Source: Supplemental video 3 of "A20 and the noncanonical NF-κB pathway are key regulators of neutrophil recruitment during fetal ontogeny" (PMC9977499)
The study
The authors compare fetal and adult neutrophils and study NF-κB signalling and the ubiquitin-modifying enzyme A20 (gene Tnfaip3) in them. Part of the work uses intravital microscopy of living, anaesthetised mice to follow leukocyte recruitment from blood vessels into inflamed tissue.

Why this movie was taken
It compares mice with Tnfaip3 deletion targeted to mature neutrophils (Tnfaip3 fl/fl Ly6g-Cre, top panel, labelled) with Ly6g-Cre control mice (bottom panel, labelled). Each panel shows a postcapillary venule of the cremaster muscle, 2 h after intrascrotal injection of 500 ng TNF-α to cause sterile inflammation. The images are greyscale, with no colour-coded marker; 40× water immersion objective, CCD camera. Venules chosen for the study were 20 to 40 µm in diameter. Each vessel was recorded for about 1 min; the printed clock runs from 00:00 to 01:00, read here as minutes:seconds. Scale bars 30 µm.

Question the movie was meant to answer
Does loss of A20 in neutrophils affect leukocyte rolling and adhesion in inflamed venules, and if so, how?

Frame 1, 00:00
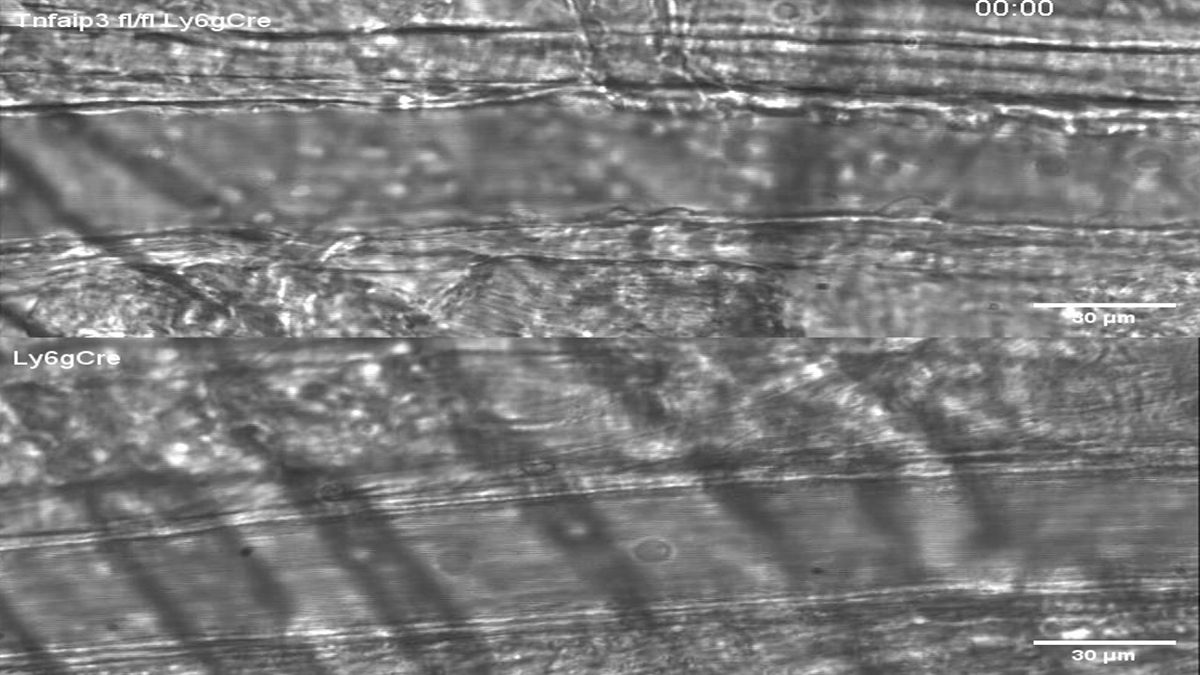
Each panel shows a postcapillary venule, roughly 40 µm across once the picture's compression across the vessel is allowed for, running through cremaster muscle; this is where leukocytes normally leave the blood during inflammation. In other work, TNF-α makes the endothelium display E- and P-selectin and ICAM-1. Neutrophils roll on the selectins through PSGL-1 and other ligands, then activated β2 integrins (LFA-1, Mac-1) arrest them on the wall. A20 restrains NF-κB signalling, and Ly6g-Cre deletes it in mature neutrophils while leaving the endothelium's own gene intact. A difference between the venules could therefore reflect how primed the neutrophils are to roll or stick, or indirect effects of their altered signalling on the vessel.

The A20-deficient venule already appears to hold many leukocytes: pale, blurred bodies crowd much of the lumen, with a few fainter round outlines further along. Many are probably cells on the vessel's upper or lower wall, outside the focal plane. The control venule holds only a few distinct round cells, one about 8 µm wide, and its streaked lumen suggests fast-moving blood.

Without a marker, neutrophils cannot be told from other leukocytes, though they usually dominate at this stage. Nor can one frame separate rolling, arrested and free-flowing cells; that depends on which cells keep their place over the coming minute.

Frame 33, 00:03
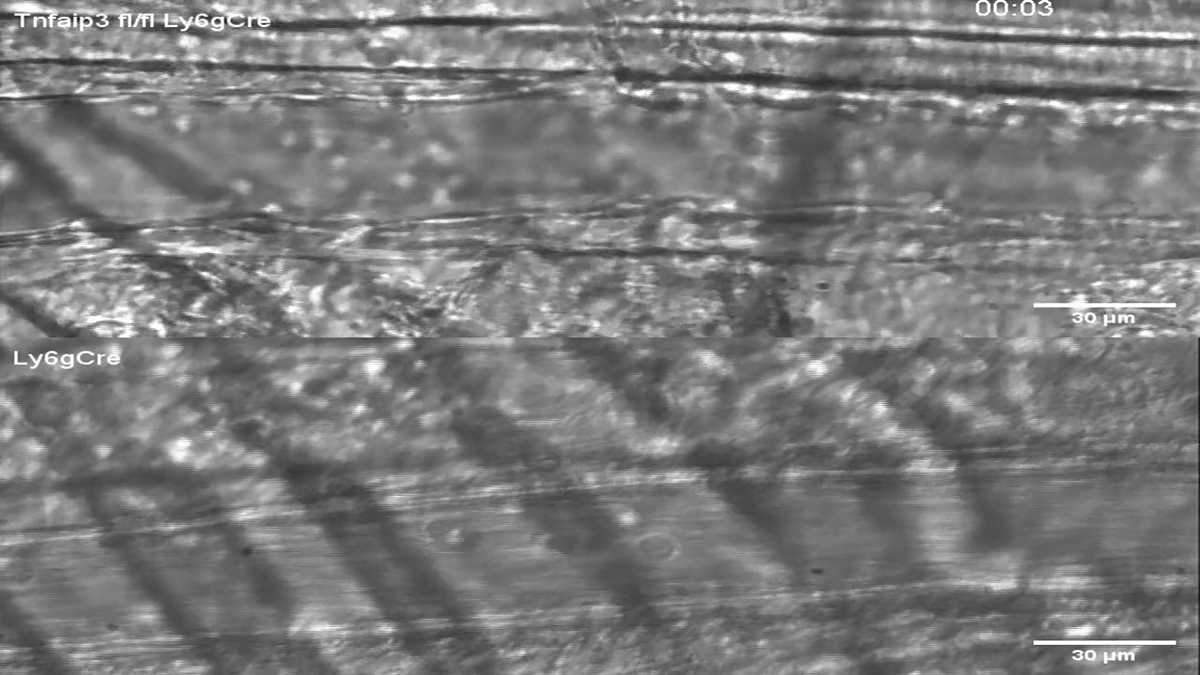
Both venules show rolling beside leukocytes that hold still. In the A20-deficient venule, two pale cells near the lower wall keep their places throughout these three seconds, apart from shared tissue movement. Rolling cells usually cover several micrometres per second, so holding still suggests integrin bonds to endothelial ligands such as ICAM-1 rather than transient selectin bonds. Other leukocytes there clearly roll: one along the upper wall moves downstream at about 4 µm/s, and at least two further into the lumen at about 4–6 µm/s, as expected if selectin bonds form at the cell's front while they break at its rear.

The control venule also supports both steps. Its distinct round cell returns to nearly the same place after a small back-and-forth shift, while streaks of blood continue past it. A smaller bright cell advances about 10 µm, rolling at 3–4 µm/s, and a second upstream rolls at a similar or slightly higher pace.

The faint outlines further along the A20-deficient venule have gone, but its focus has shifted, so this does not show detachment. More cells seem wall-associated there, though three seconds cannot establish adhesion rates.

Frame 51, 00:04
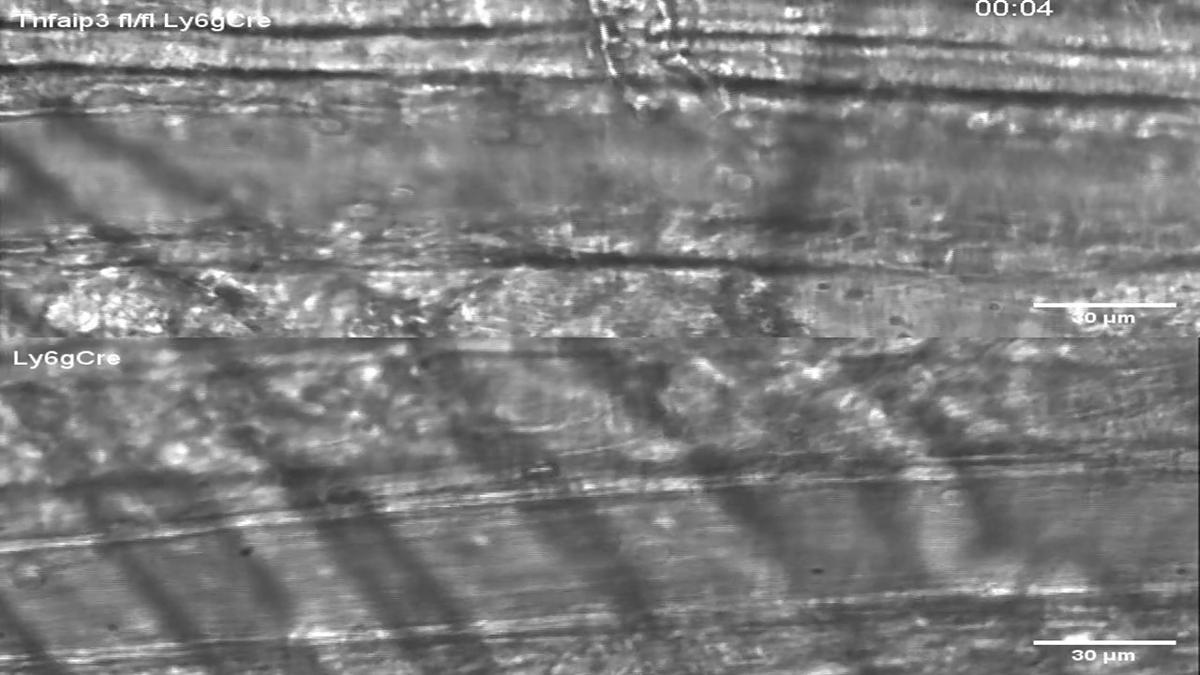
Leukocytes in the A20-deficient venule now show both rolling and firm adhesion. Near the upper wall, one round, outlined cell travels about 6 µm along the vessel in roughly half a second, well beyond the shared tissue shift. About 10 µm/s is far slower than the streaming blood and suggests rolling, probably on selectin bonds that form at the cell's front as they break at its rear. Another outlined cell nearer the lower wall may be moving similarly. Meanwhile a pale cell near the lower wall still holds its place, strengthening the case for integrin-mediated arrest. Focus has shifted in depth again, so the fading of other pale bodies and the new outlines are not evidence of detachment or recruitment.

In the control venule, the small bright cell advances a further 6–8 µm, supporting slow rolling. The stationary round cell keeps its place, then fades as the focus changes, so its release cannot be inferred. Both genotypes therefore support rolling, and the difference remains one of cell numbers still to be established.

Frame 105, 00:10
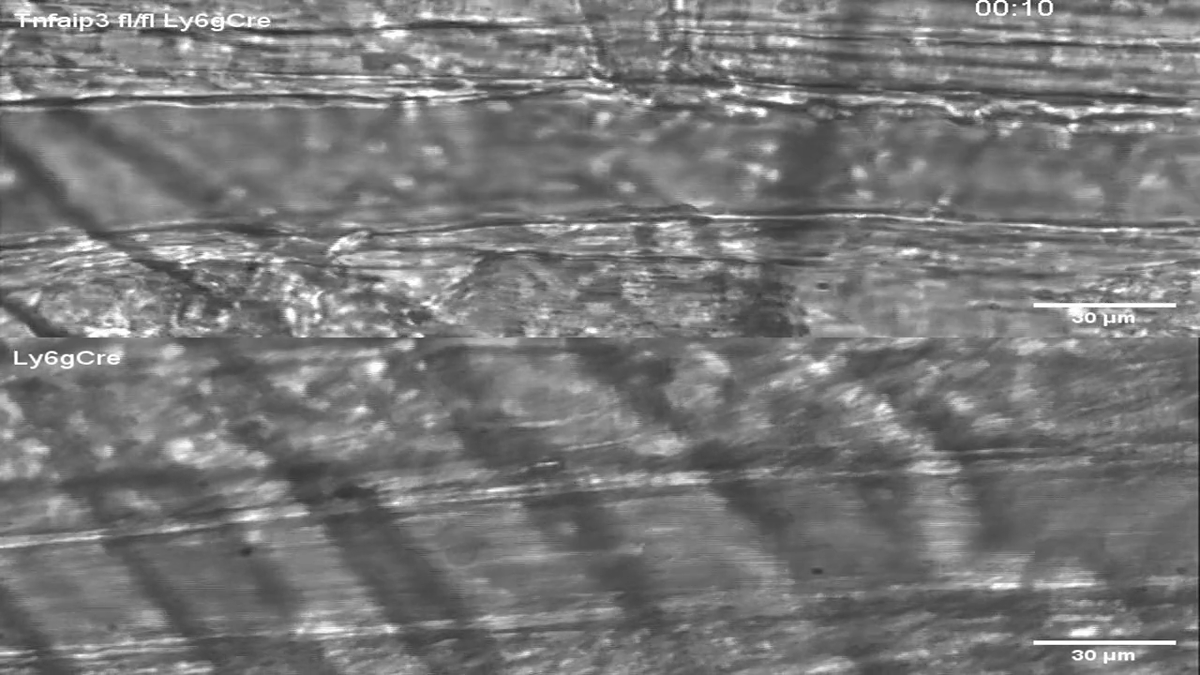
The A20-deficient venule keeps a wall-associated leukocyte population while others roll through it. When focus shifts at about 00:09, pale bodies reappear across much of the lumen, too quickly for fresh recruitment, and several lie where they lay at the start. This supports the suggestion that many sit on the upper or lower wall. Before the shift, one outlined leukocyte near the lower wall holds its place for about four seconds, consistent with integrin-mediated arrest. Another near the upper wall slows to about 1 µm/s, as a rolling cell might when integrins begin to engage, while one near the lower wall rolls past at about 12 µm/s.

The control venule is busier than a single view suggests. At least three leukocytes roll, at about 3 to 12 µm/s, while the distinct round cell seen at 00:00 still has not moved, consistent with arrest. Near 00:10 one small pale roller suddenly jumps about 20 µm downstream in under half a second, so its wall bonds probably failed and the blood carried it off.

The A20-deficient venule still looks more densely occupied, perhaps because heightened NF-κB signalling primes adhesion, but differing focal planes prevent a fair count.

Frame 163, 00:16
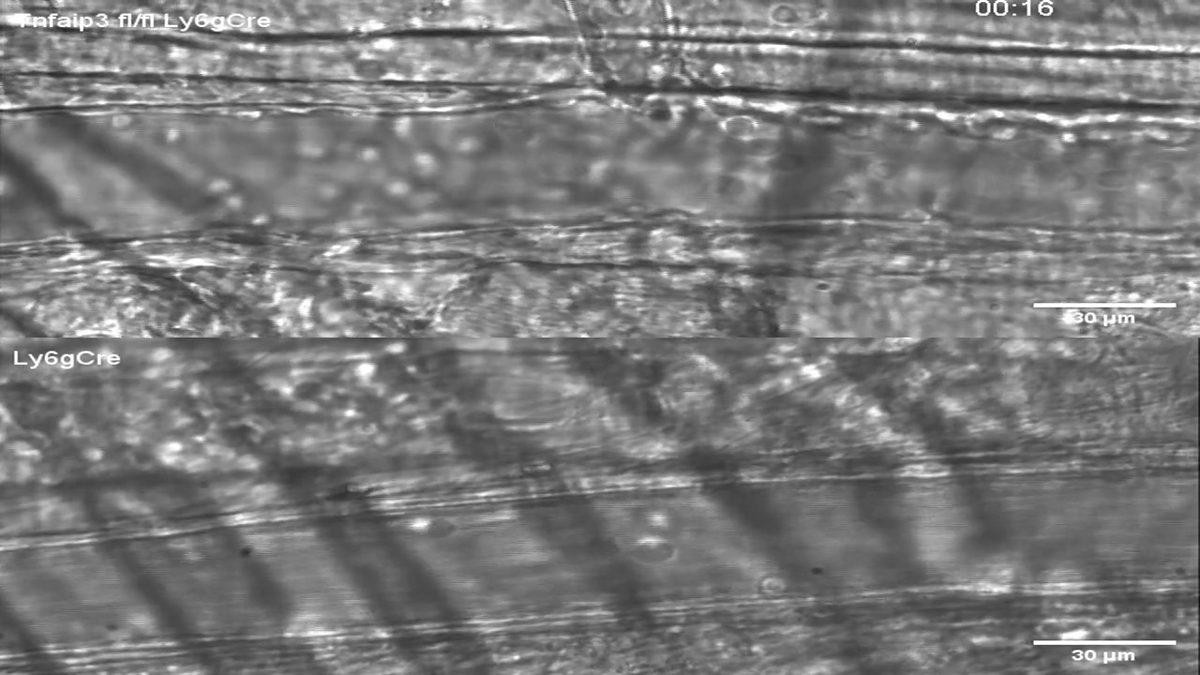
The A20-deficient venule is holding firmly adherent leukocytes. When focus moves away at about 00:12–00:13, the pale bodies vanish from one stretch of the lumen. When it returns at about 00:15, cells beside the lower wall and several bodies further along reappear close to their earlier positions, allowing for tissue shift. Rolling cells would probably have moved tens of micrometres in those seconds, so this fits integrin-mediated arrest, although continuous tracking was interrupted. By 00:16 many sharper, round cells dot the lumen, revealed by focus rather than newly recruited.

The control venule shows a leukocyte passing from rolling towards arrest. A small pale cell that had been rolling at about 11 µm/s reaches the stationary round cell near the start of the interval and slows to about 0.5 µm/s beside it, as if selectin bonds were giving way to integrin bonds, or as if contact with its neighbour helped hold it. The round cell itself still keeps its place after 16 seconds. Two other leukocytes roll past at several micrometres per second. Control neutrophils can therefore probably roll, slow and stay, while the A20-deficient venule still appears more densely occupied.

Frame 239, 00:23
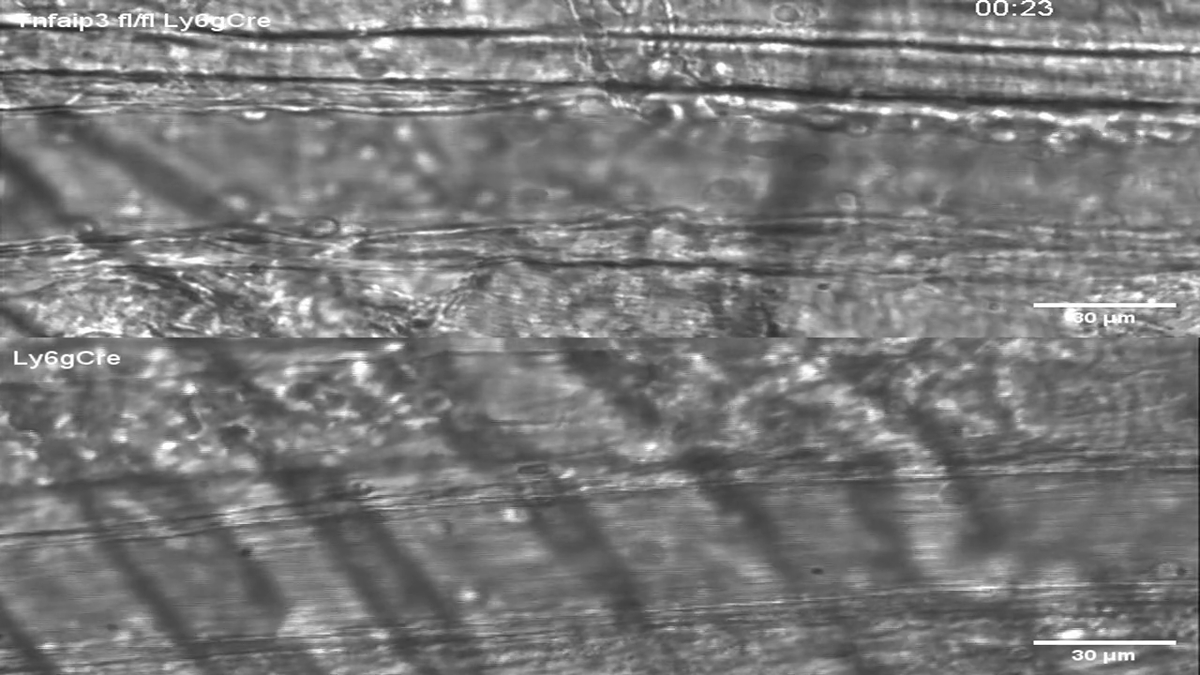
Much of the A20-deficient venule's leukocyte load looks firmly adherent while other cells roll between them. The cells beside the lower wall, one bright cell at the upper wall and several pale bodies further into the lumen stay within about 1–2 µm through 00:23, with little interruption from focus changes, which strengthens the case for integrin-mediated arrest. Several leukocytes pass them at about 5–10 µm/s, so rolling is not lost without A20.

The control venule mainly shows rolling. One bright cell travels about 20 µm in seven seconds, at several micrometres per second initially and nearer 1 µm/s from about 00:19 to 00:22. Such uneven motion fits selectin bonds breaking and reforming, perhaps with brief integrin engagement, but the cell does not arrest. A second follows at roughly 7 µm/s around 00:17–00:18. Firm adhesion persists too: the large round cell keeps its place, and its small pale neighbour creeps at about 1 µm/s until about 00:20 and then almost stops. The two venules therefore differ more in how many cells are retained than in whether any are.

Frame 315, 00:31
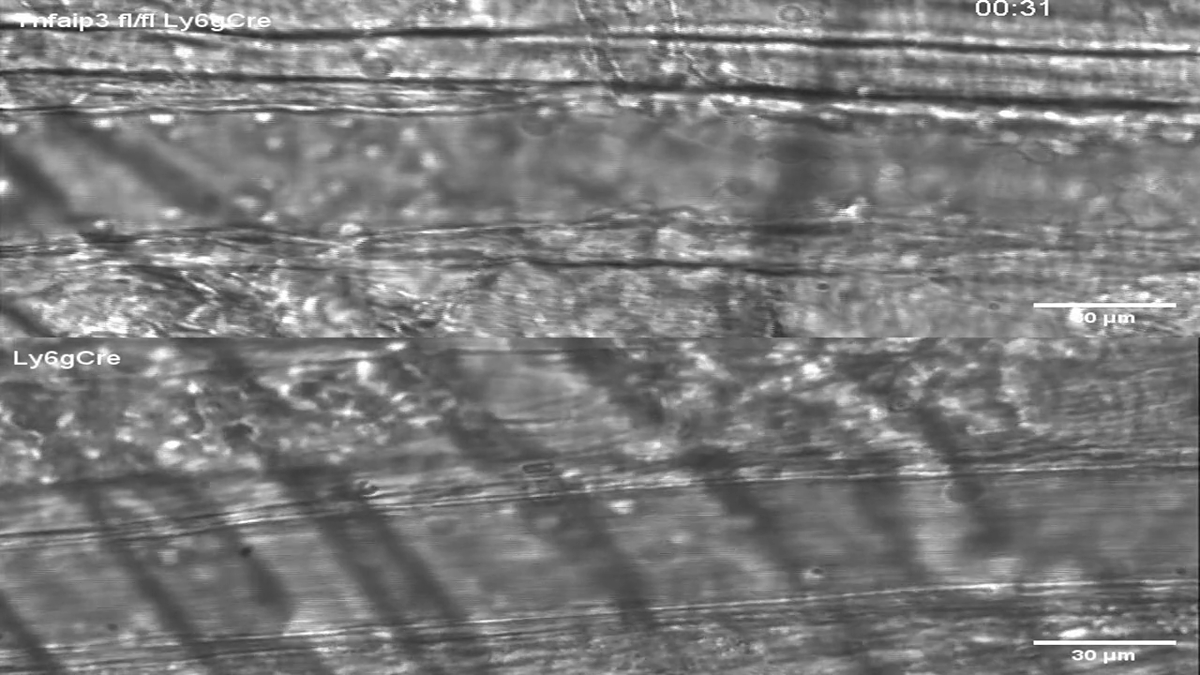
The A20-deficient venule keeps a fixed population while new leukocytes roll in along its upper wall. A bright cell there stays at one spot throughout, consistent with integrin-mediated arrest, and two cells beside the lower wall hold their places to within about 1 µm. From about 00:24, three or more leukocytes enter one after another along the upper wall and slow to about 2–4 µm/s as they approach the arrested cell. Such slowing fits rolling in which partly activated LFA-1 supplements selectin bonds, as shown for neutrophils in other work [PMC8417109]. Near the lower wall, some cells pass faster, and one pauses briefly near 00:23–00:26 before rolling on.

The control venule again mainly shows rolling. A bright leukocyte enters upstream around 00:28 and covers roughly 25–30 µm by 00:31, about 10–12 µm/s, while another in mid-lumen averages near 3 µm/s. Differences in selectin bond number or local flow could explain these speeds. Their brief disappearance around 00:26 coincides with a focus shift, not release. The contrast continues to suggest more slow rolling and lasting wall contact without A20.

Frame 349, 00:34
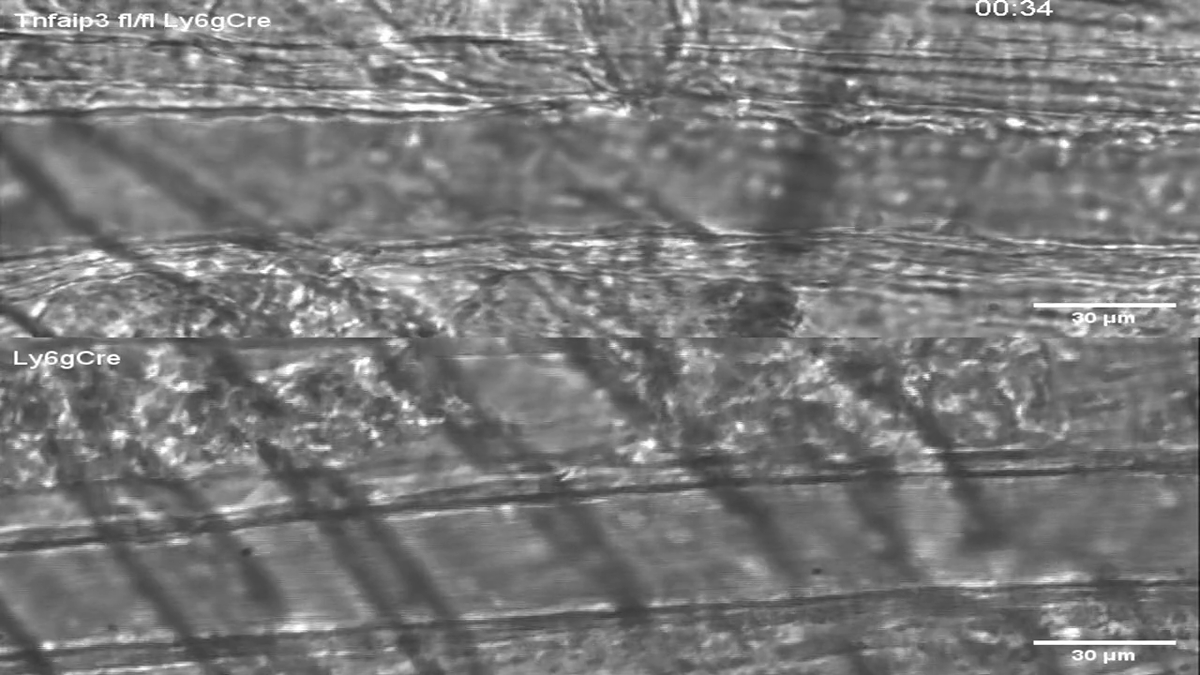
The A20-deficient venule shows both steps of recruitment side by side. Along its upper wall, one bright leukocyte seems to advance about 10 µm in the first second, a rolling pace, while another just downstream keeps its place until about 00:33. A cell beside the lower wall also stays within roughly 1 µm over the same two seconds, adding support for integrin-mediated arrest. By 00:34 the upstream half looks nearly empty and pale bodies crowd the downstream half; focus shifted just then, so this is not detachment or recruitment, but it suggests that wall-associated cells occupy much of the vessel's length.

In the control venule, two bright leukocytes keep moving: the leader at about 2 µm/s, the follower at about 6–7 µm/s if tracked correctly, so that it nearly catches up by 00:34. Different numbers of selectin bonds could explain their unequal speeds. Both genotypes therefore roll, and prolonged retention remains the likelier effect of losing A20.

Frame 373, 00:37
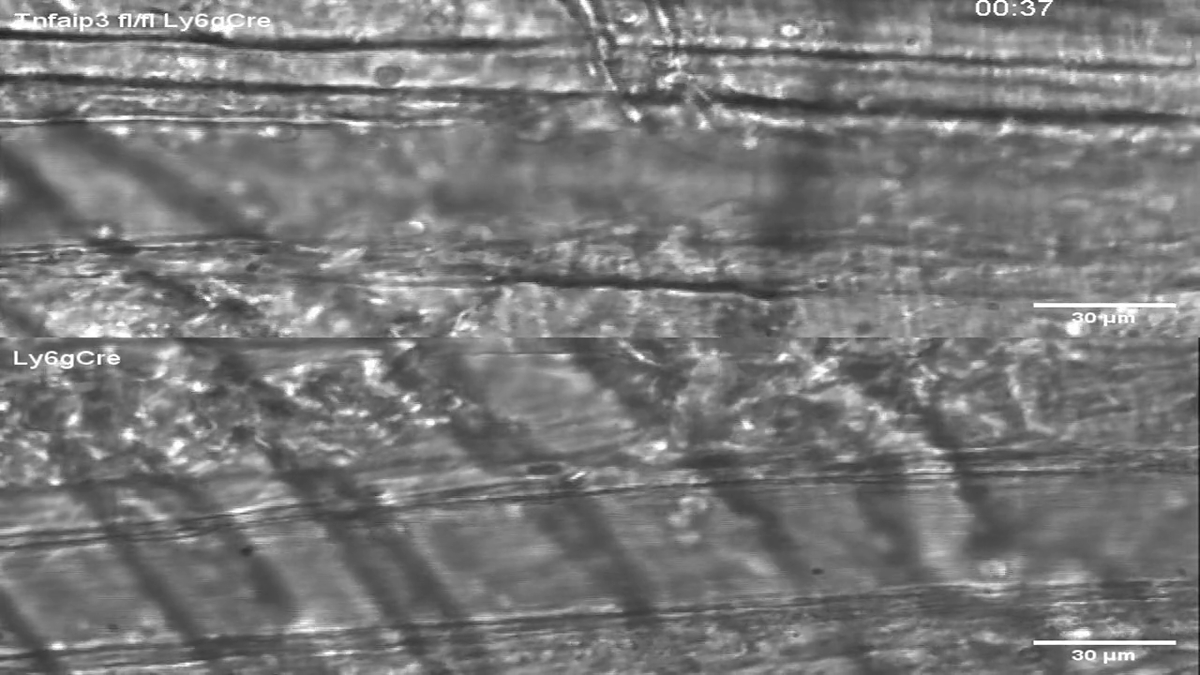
The A20-deficient venule had not lost its upstream leukocytes when that half looked empty at 00:34. As focus shifts at about 00:35–00:36, a row of pale cells along the upper wall and a few beside the lower wall come into view together, too quickly for fresh capture. Through 00:37, about a second, the clearest of these keep their places to within roughly 1–2 µm, while one or two further into the lumen may creep a few micrometres. That fits integrin-mediated arrest alongside very slow rolling, though a second is too brief to separate the two. Leukocytes probably line this wall along much of its length.

In the control venule, the two leukocytes that were closing on each other now probably form a touching pair, having advanced at roughly 3–5 µm/s. This still fits selectin-dependent rolling. The follower may have caught up, or the pair may be interacting through L-selectin and PSGL-1, but their contact alone cannot show this.

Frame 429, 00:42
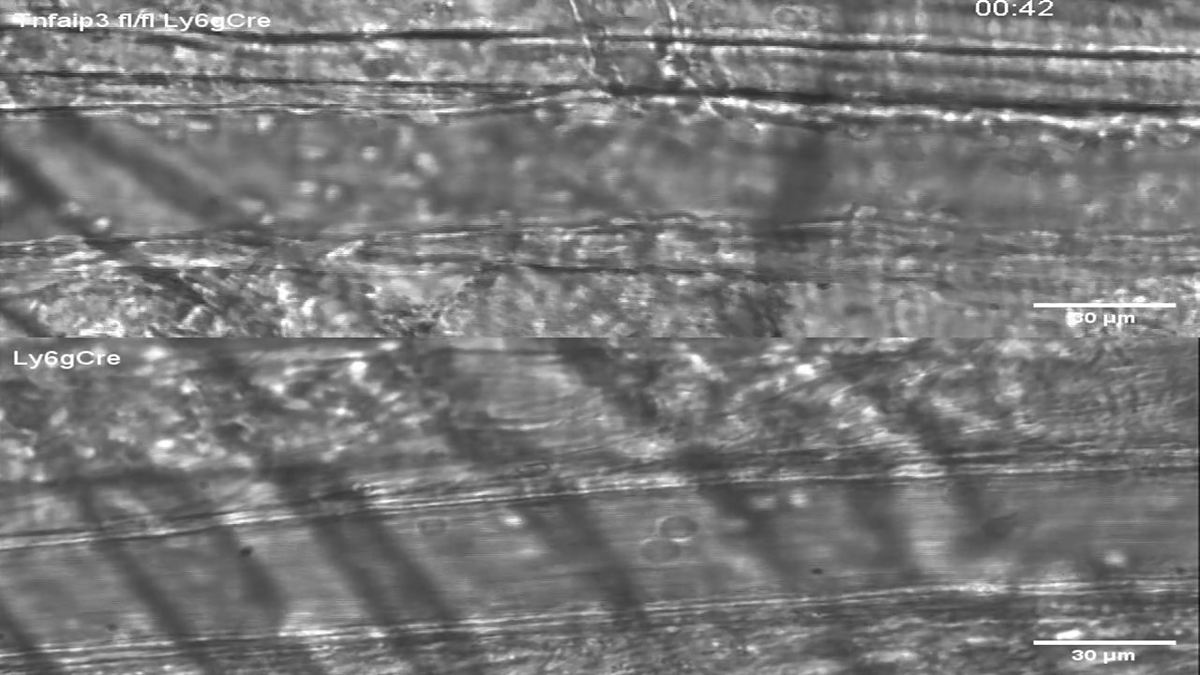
The A20-deficient venule keeps many leukocytes in prolonged wall contact, but part of that population is moving. A cell beside the lower wall stays within about 1–2 µm from 00:37 to 00:42, and others near it also hold position from about 00:39, which fits integrin-mediated arrest. Along the upper wall, at least two cells creep downstream at roughly 1–2 µm/s until about 00:41, probably slow rolling, in which LFA-1 could supplement selectin bonds. In the lumen, one leukocyte slows from about 5 µm/s to below 1 µm/s after 00:40, so rolling can pass into near-arrest within seconds.

Control leukocytes often roll faster: a newly visible bright cell covers about 14 µm in a little over three seconds, and two bright cells, probably the earlier pair, advance roughly 20 µm in five. Of two touching outlined cells in mid-lumen, one is the round cell that has kept this place since 00:00, while the other rolls past it at about 8 µm/s. In other studies a leukocyte counts as adherent after 30 s without moving [PMC7700516], so the control venule does support firm adhesion. The genotypes differ in the extent of slow rolling and retention rather than in the ability to adhere.

